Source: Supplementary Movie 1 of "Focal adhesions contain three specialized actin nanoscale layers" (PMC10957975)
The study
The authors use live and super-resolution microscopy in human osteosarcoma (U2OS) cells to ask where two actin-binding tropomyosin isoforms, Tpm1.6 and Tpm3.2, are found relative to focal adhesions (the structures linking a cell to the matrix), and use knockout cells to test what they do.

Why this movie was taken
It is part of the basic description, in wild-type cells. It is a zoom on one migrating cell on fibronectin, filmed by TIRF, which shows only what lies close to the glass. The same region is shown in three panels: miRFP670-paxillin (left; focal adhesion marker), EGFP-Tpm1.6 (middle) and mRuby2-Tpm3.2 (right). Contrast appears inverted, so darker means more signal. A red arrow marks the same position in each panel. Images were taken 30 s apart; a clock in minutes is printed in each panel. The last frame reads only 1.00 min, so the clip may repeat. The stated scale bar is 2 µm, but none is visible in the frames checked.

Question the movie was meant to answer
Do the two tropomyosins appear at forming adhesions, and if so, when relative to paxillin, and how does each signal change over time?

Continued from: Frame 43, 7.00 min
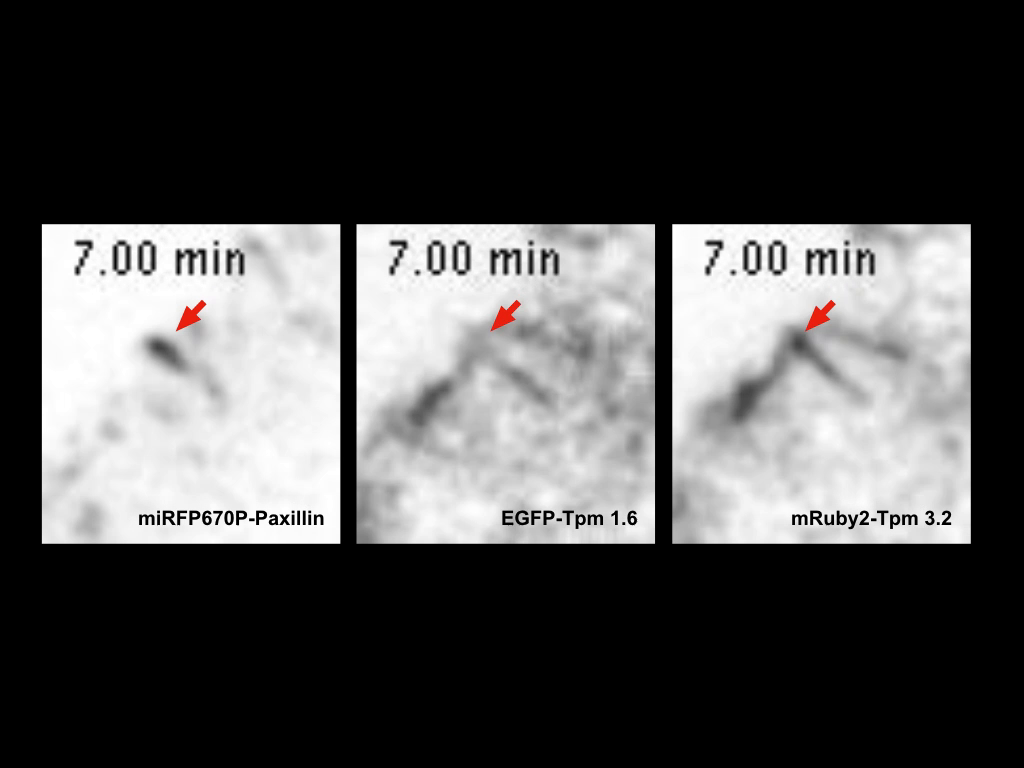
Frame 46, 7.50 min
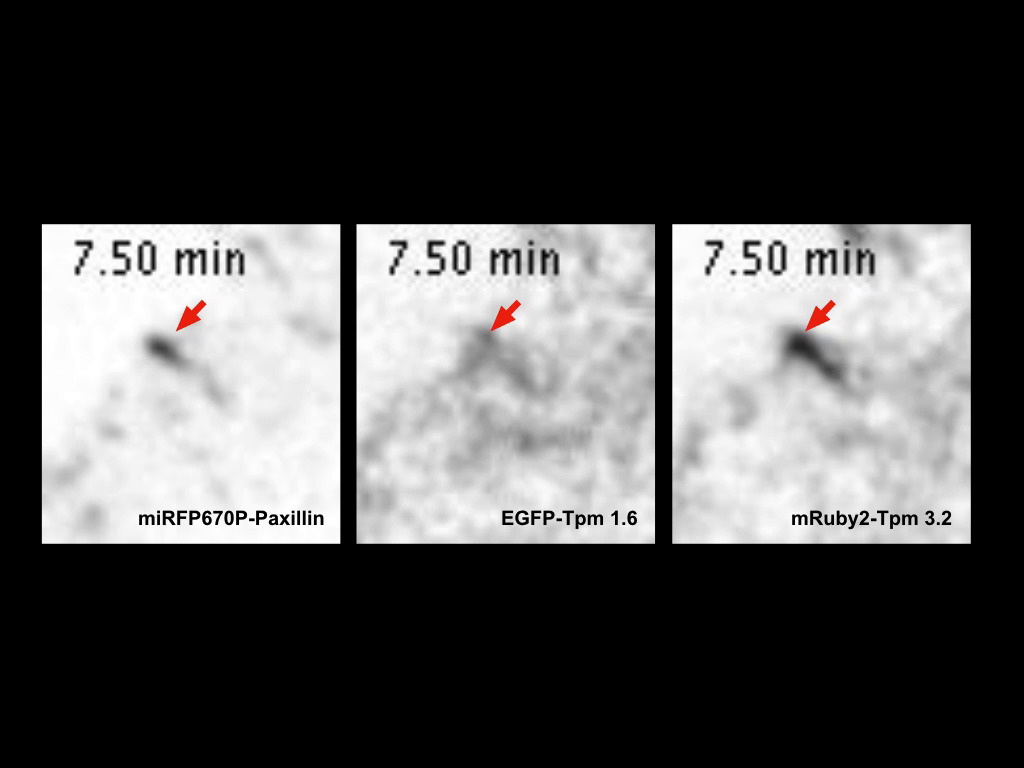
The arrowed adhesion has concentrated Tpm3.2 at the scaffold end of its inward bundle while losing most of the surrounding actin architecture. Within 30 s Tpm3.2 thickens into a dense wedge that closely overlaps the paxillin rod and the nearer part of the shaft, leaving the inner end thin. Tpm1.6 still marks the same shaft with a fainter line, but it shows no comparable build-up and is partly blurred by a diffuse patch around the adhesion. The isoforms therefore still share the bundle and differ mainly in where they concentrate, suggesting that Tpm3.2 can accumulate at the adhesion without a matching rise in Tpm1.6. The bundle has now kept one axis for about two minutes, although its thickness changes from frame to frame.

Paxillin's rod and faint tail barely change, so the tropomyosins again redistribute on a steadier scaffold.

The edge band almost vanishes in both isoforms, and the Tpm3.2 fan on the other side is gone, ending the proposed bridge. Disassembly is likely, but membrane lifting from the glass could contribute, even though neighbouring paxillin spots remain.

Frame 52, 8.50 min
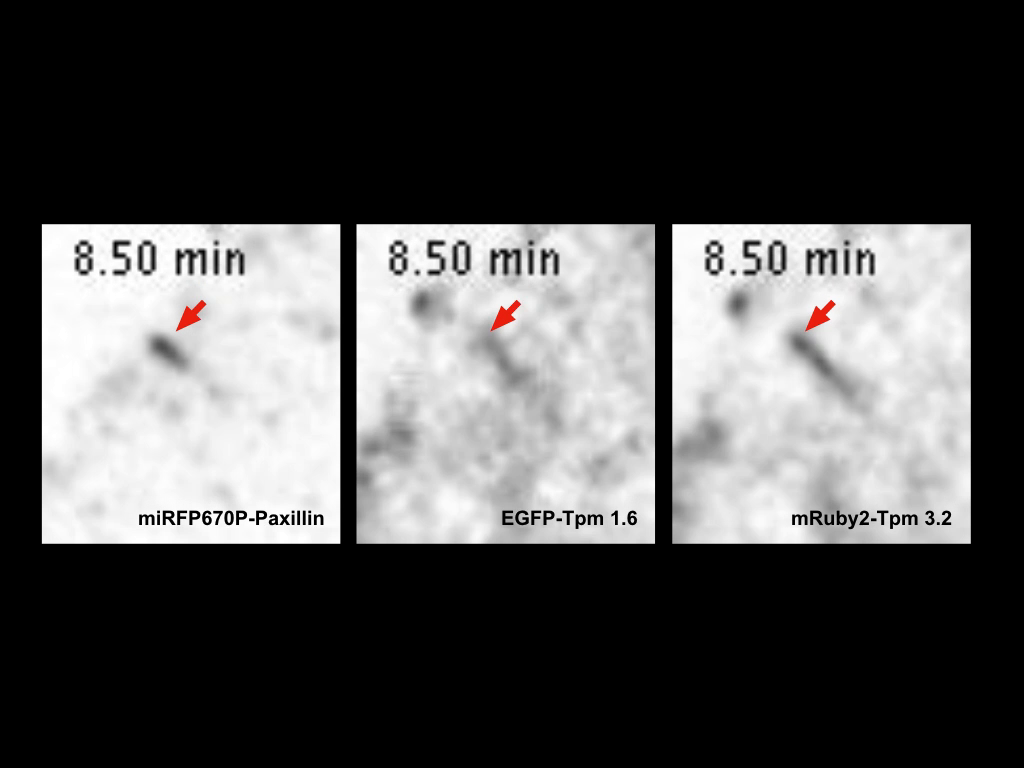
The arrowed adhesion lengthens the bundle it has held on its inward axis, then keeps mainly the part nearest its scaffold. By 8.00 min the compact Tpm3.2 wedge has stretched into a tapering bundle running from the paxillin rod well into the cell, and Tpm1.6 is clearer along the same line. By 8.50 min Tpm3.2 is fainter and shorter but still straight, while Tpm1.6 retreats to a short, patchy segment. Both isoforms have now marked this axis in every frame for about three minutes. That persistence and its single anchor fit a radial (dorsal) stress fibre, probably under tension from arcs deeper in the cell, although lifting of the inner end from the glass could also shorten it.

Paxillin's rod holds while its faint tail weakens, so Tpm3.2 now extends clearly farther inward than the dense scaffold.

A curved strand carrying both isoforms appears beside the adhesion at 8.00 min and is gone 30 s later. Both then mark a round focus just beyond the adhesion's outer end, without paxillin; this may be a small protrusion or ruffle touching down, not yet an adhesion.

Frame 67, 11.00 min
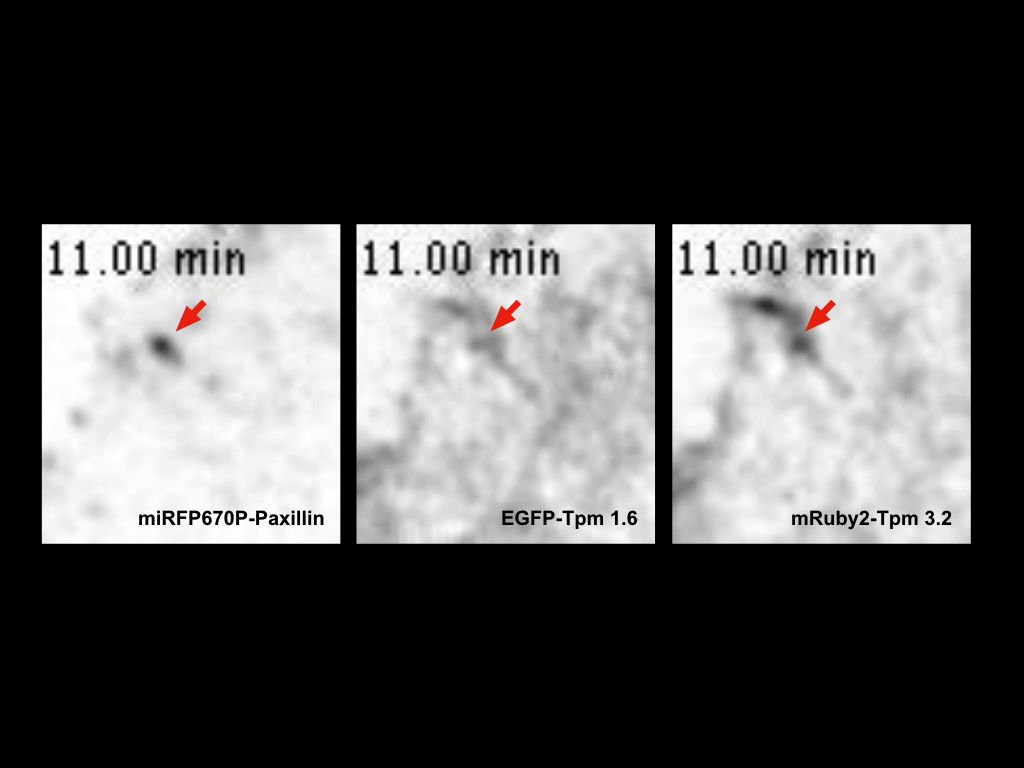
The arrowed adhesion keeps its inward filament bundle, now about 5.5 min old, while the Tpm3.2 near its scaffold rises and falls. A line persists in every frame from 8.50 to 11.00 min, supporting a lasting, probably tension-bearing attachment. Tpm3.2 thickens over the inner part of the paxillin rod at 9.00 min, thins, then gathers over the scaffold at 10.00 min and becomes a compact focus with a long, thin tail by 10.50 min. Tpm1.6 mostly follows as a faint line along the shaft without a comparable peak at the adhesion. Paxillin shortens from a rod to a dense, compact patch, which suggests remodelling more than disassembly.

The cell meanwhile starts new paxillin sites around it. A broad patch beside the adhesion strengthens from 9.00 min and persists with no tropomyosin focus. At 10.50 min small spots appear farther back along the margin and out beyond the adhesion, near where tropomyosin patches had come and gone since 8.50 min. Filaments may thus have preceded paxillin at the outer spot but were not needed in visible amounts for the side patch; either could be a nascent adhesion or a passing cluster.

By 11.00 min a dense Tpm3.2 arc, weaker in Tpm1.6, joins the adhesion's outer end and runs outward, mostly without matching paxillin. It is probably a new edge bundle, or a ruffle touching the glass.

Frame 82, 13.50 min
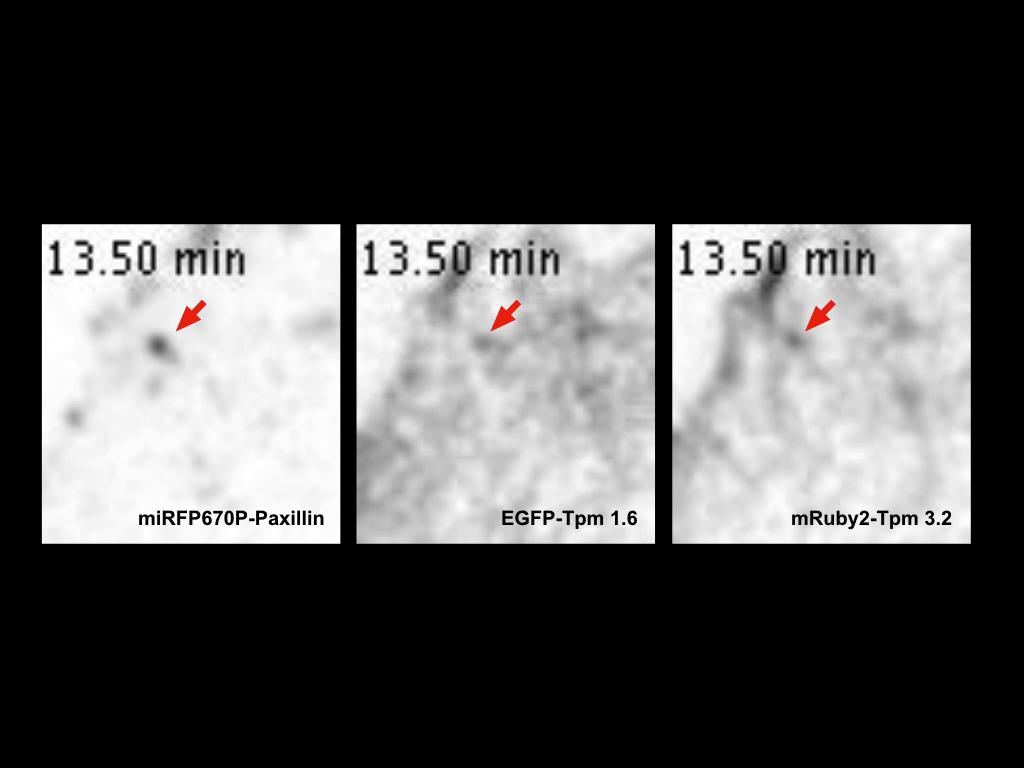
The arrowed adhesion is losing its inward bundle while its paxillin scaffold persists. At 11.50 min the bundle is still conspicuous, with Tpm3.2 thick along it and Tpm1.6 on the same shaft. By 12.00 min Tpm3.2 shrinks to a short focus with a thin tail, then a focus alone. Tpm1.6 instead traces a faint line inward at 12.50 and 13.00 min, so the isoforms separate along the bundle. By 13.50 min only small foci remain in both, and paxillin is slightly weaker but still compact. The attachment therefore lasted about six minutes in Tpm3.2, from 5.50 min, ending probably through disassembly, though its shaft could have lifted from the glass.

The paxillin spot farther back strengthens to 12.50 min and persists, supporting a nascent adhesion. A Tpm3.2 focus, weaker in Tpm1.6, coincides with it from 11.50 to 12.50 min and then disperses. This resembles the arrowed adhesion's early tropomyosin burst, but here paxillin was already visible. The outer paxillin spot is strongest at 11.50 min and remains weaker, whereas the broad patch beside the adhesion fades after 12.50 min. Along the margin, the outer arc breaks up and both isoforms form new edge bands by 13.50 min.

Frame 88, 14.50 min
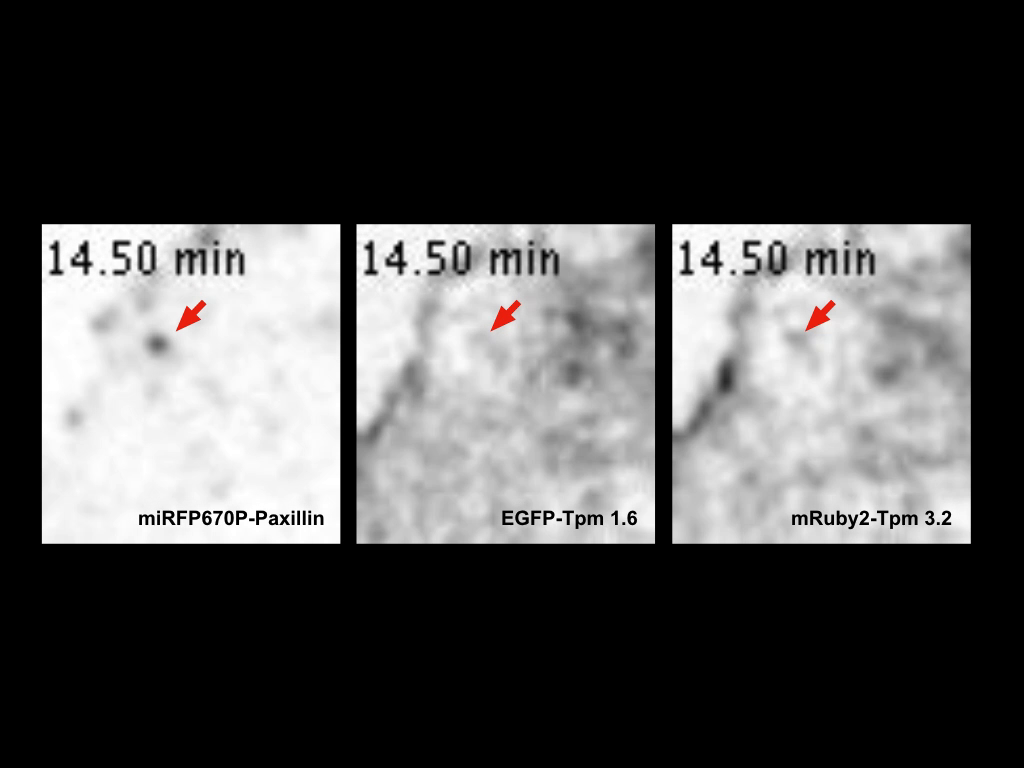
The arrowed adhesion is shedding most of its remaining tropomyosin-coated filaments while its paxillin scaffold stays in place. At 14.00 min Tpm3.2 still forms a compact focus on the scaffold, while Tpm1.6 is reduced to a faint line leading inward. By 14.50 min Tpm3.2 has faded to a weak smudge and Tpm1.6 is barely above background. Paxillin loses its short inward tail and rounds up, only slightly weaker, probably because the adhesion now carries little directed tension, although force is not measured.

The cell meanwhile gathers both isoforms into a thin, dense line along its margin, with the strongest Tpm3.2 focus where paxillin is not concentrated. The margin also shifts slightly inward there, so this edge bundle may be contracting. The nascent adhesion farther back lies near this bundle but its paxillin weakens, leaving its maturation uncertain.

Deeper in the cell, both tropomyosins rise in matching patches without paxillin, perhaps new meshwork or closer contact with the glass.

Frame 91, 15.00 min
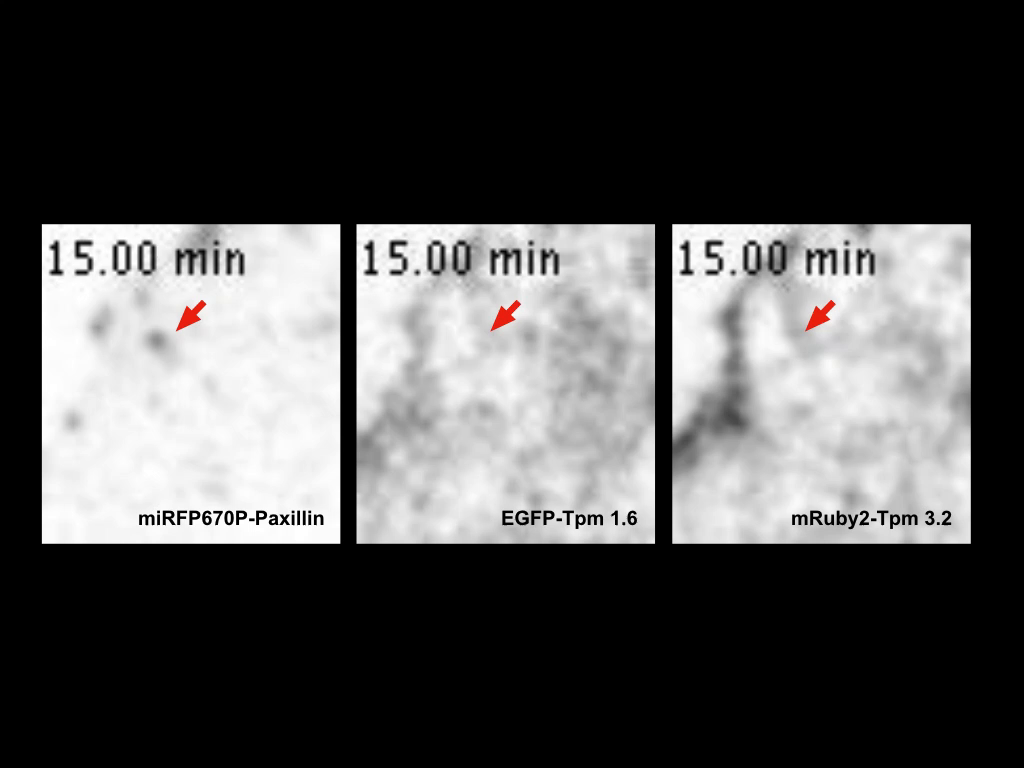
The arrowed adhesion has now lost its distinct tropomyosin-coated filaments and is losing its scaffold. Tpm3.2's residual smudge and Tpm1.6's faint trace merge into background, while paxillin falls by more than a quarter in 30 s but remains a discrete patch with a slight inward smear. A marginal paxillin spot brightens slightly at the same time, so this is not a general dimming of the label. Loss of the tropomyosin-marked bundle therefore precedes most of the scaffold loss here, probably marking the start of disassembly, although one sharply weaker frame does not establish that it will finish.

The cell meanwhile thickens the actin along its margin. Tpm3.2 spreads from a thin line with one focus into a broad, branched band, whereas Tpm1.6 disperses into a diffuse patch. The broadening weakens my suggestion of a contracting edge bundle; new assembly or flattening onto the glass could explain it.

One limb of the Tpm3.2 band overlaps that brightening marginal paxillin spot, suggesting filament recruitment to an existing scaffold there. The band's densest part still lacks matching paxillin. Deeper in the cell, the matching tropomyosin patches disperse, so they were transient.

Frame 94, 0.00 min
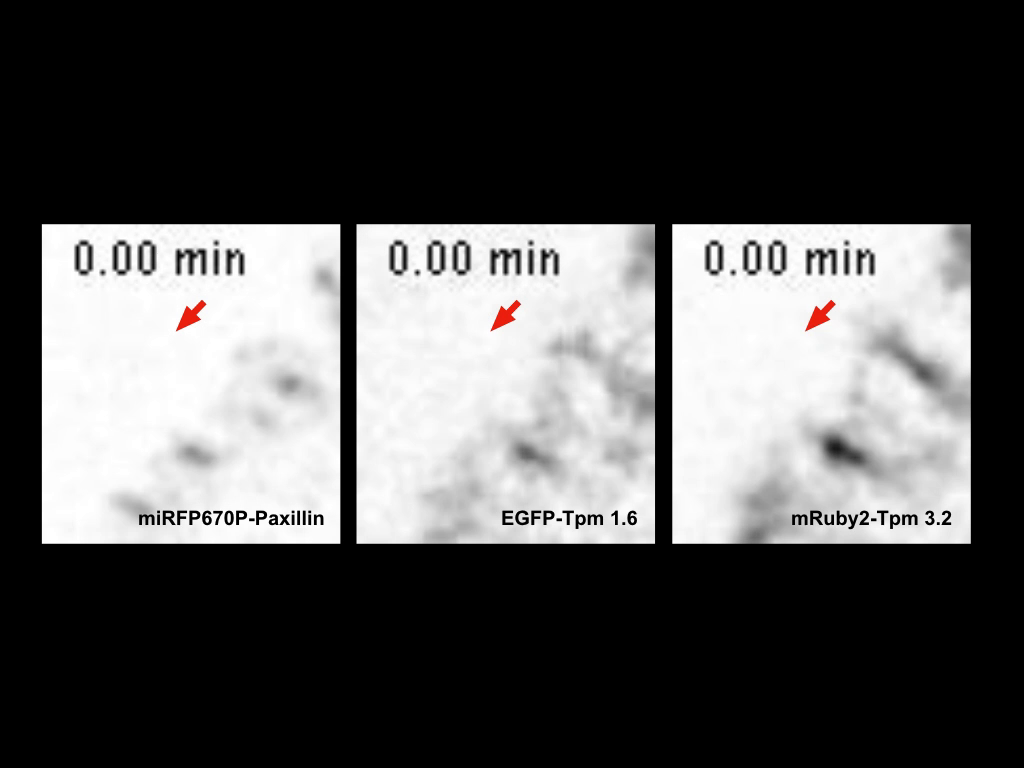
The cell has not changed here: the clock returns from 15.00 to 0.00 min as the recording restarts, so the missing adhesion and retracted margin are not a sudden disassembly. The last time point adds no further decay, so whether the arrowed scaffold goes on to disassemble remains unknown.

Setting the start beside the end shows the net result. The cell has advanced over the bare matrix at the arrow and built an adhesion there, while the paxillin patches that lined the starting margin are no longer distinct at their original sites. Adhesion turnover has thus accompanied protrusion.

At the arrow, both tropomyosins were already strong when paxillin first became clear, and paxillin took until 5.00 to 6.00 min to reach its own peak. The filaments rearranged for the first few minutes, were then held as one inward bundle of varying thickness from 5.50 to about 11.50 min, and were lost before most of the paxillin. This suggests early recruitment followed by a persistent bundle with changing tropomyosin load on a longer-lived scaffold, but one adhesion cannot show what either isoform does.

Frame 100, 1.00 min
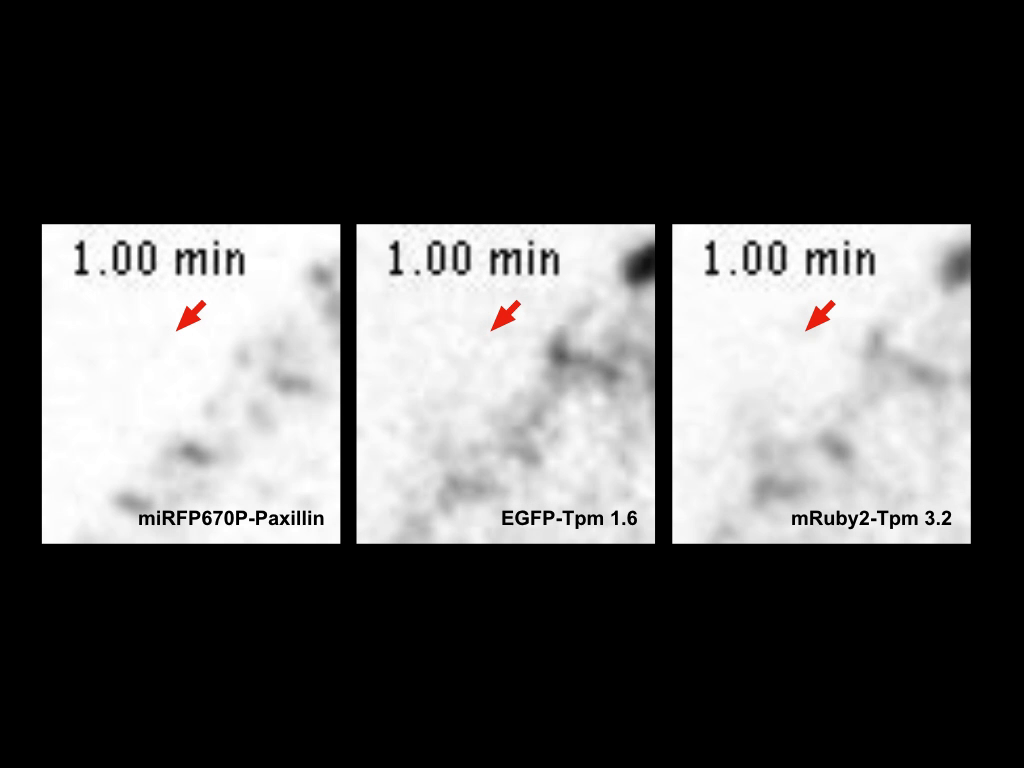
This is the replayed opening minute, before the arrowed adhesion forms: the tropomyosins at the older adhesions change within 30 s on scaffolds that hold. At the nearest one, the dense Tpm3.2 focus loses most of its strength by 0.50 min, yet a small focus still overlaps paxillin at 1.00 min, while Tpm1.6 is barely distinct from its meshwork. Paxillin there stays compact, and the next patch, at the end of the margin, strengthens slightly. Filaments may be leaving the adhesion, or tropomyosin may be exchanging on filaments that stay.

At 0.50 min both isoforms trace a thin band along the margin linking these sites, and by 1.00 min it has broken up. The cell probably assembled a short-lived edge bundle, although brief membrane contact with the glass would look similar. Farther along, Tpm1.6 and Tpm3.2 gather into a matching branch near weak paxillin, and a dense focus appears beside the outermost paxillin spot.

The arrowed site remains empty in all three channels, so no tropomyosin precursor is detectable there through 1.00 min.

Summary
Paxillin scaffolds at integrin adhesions couple fibronectin to actin, and tropomyosins mark the filaments attached to them. At 0.00 min the cell margin holds several adhesions, some bearing both tropomyosins, while the arrowed matrix is bare. By 2.00 min the cell has protruded there and built an adhesion with faint paxillin and strong Tpm1.6 and Tpm3.2. Paxillin then strengthens, is densest at 5.00 to 6.00 min, and lengthens inward to join a paxillin streak that had sat behind it since 3.00 min.

The tropomyosins change faster than the scaffold. Their pattern is rearranged every 30 to 60 s until 5.00 min. From 5.50 to about 11.50 min both then mark one inward bundle in every frame, its thickness and Tpm3.2 load varying. In position it fits a dorsal stress fibre, a class that in U2OS cells lacks myosin II and elongates by polymerisation at the adhesion (PMC4714978). The bundle shrinks from 12.00 min and distinct tropomyosin is gone by 15.00 min, when weakened paxillin remains. The clock then restarts, so the final 1.00 min frame is the beginning again, and whether the scaffold disassembles is unknown.

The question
The movie answers partly. Both tropomyosins do appear at a forming adhesion, and early. The arrowed site is empty at 1.00 min. At 1.50 min it holds a thin Tpm3.2 strand and a trace of Tpm1.6, with paxillin barely above background. At 2.00 min Tpm3.2 and Tpm1.6 are already near 86% and 78% of the highest level each reaches at this site, whereas paxillin is near 26% of its own. Paxillin reaches half its maximum at about 4.00 min, stays near 70% from 7.00 to 13.00 min, and falls to about 40% at 15.00 min. Comparing each protein with itself avoids comparing brightness between fluorophores: the tropomyosins load early, while paxillin builds over the next three to four minutes and outlasts them. Which molecule arrives first is not resolved at 30 s. Tropomyosin fluctuates strongly throughout, and a fall in its signal need not mean filament loss: its relative Tpm3.1 exchanges on stable bundles (PMC5158027), and TIRF lifting can mimic loss. Other sites give mixed support. Tropomyosin flares preceded paxillin spots at 3.00 min along the edge and at 10.50 min beyond the adhesion, but a paxillin patch beside the adhesion (9.00 to 12.50 min) had no tropomyosin focus.

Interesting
1. One inward bundle persists for about six minutes, swinging by roughly 10 to 15 degrees, while paxillin keeps its axis and the tropomyosin load changes every 30 s. The adhesion may hold a lasting fibre whose tropomyosin exchanges. Confidence is moderate. Test: add an actin marker and FRAP of each isoform on the same bundle, with faster imaging and myosin inhibition.

2. The isoforms share the shaft and mostly rise and fall together, but Tpm3.2 forms peaks at the adhesion end (7.00, 7.50, 10.00 and 10.50 min) that Tpm1.6 does not match. They may load different segments of one bundle. Confidence is moderate to low: optical crosstalk could exaggerate the similarity, and a small displacement between the paxillin and tropomyosin images limits fine placement. Test: swap fluorophores, tag the endogenous genes, and use two-colour super-resolution.

3. Dense edge bundles form and vanish within a minute or so, often without matching paxillin (4.00, 6.50 to 7.00 min), yet some edge patches are followed by a paxillin spot. They could be precursors of arcs or of adhesions, or ruffles touching the glass. Confidence is low. Test: add a membrane marker to separate contact from assembly, and score many edge patches for later paxillin.

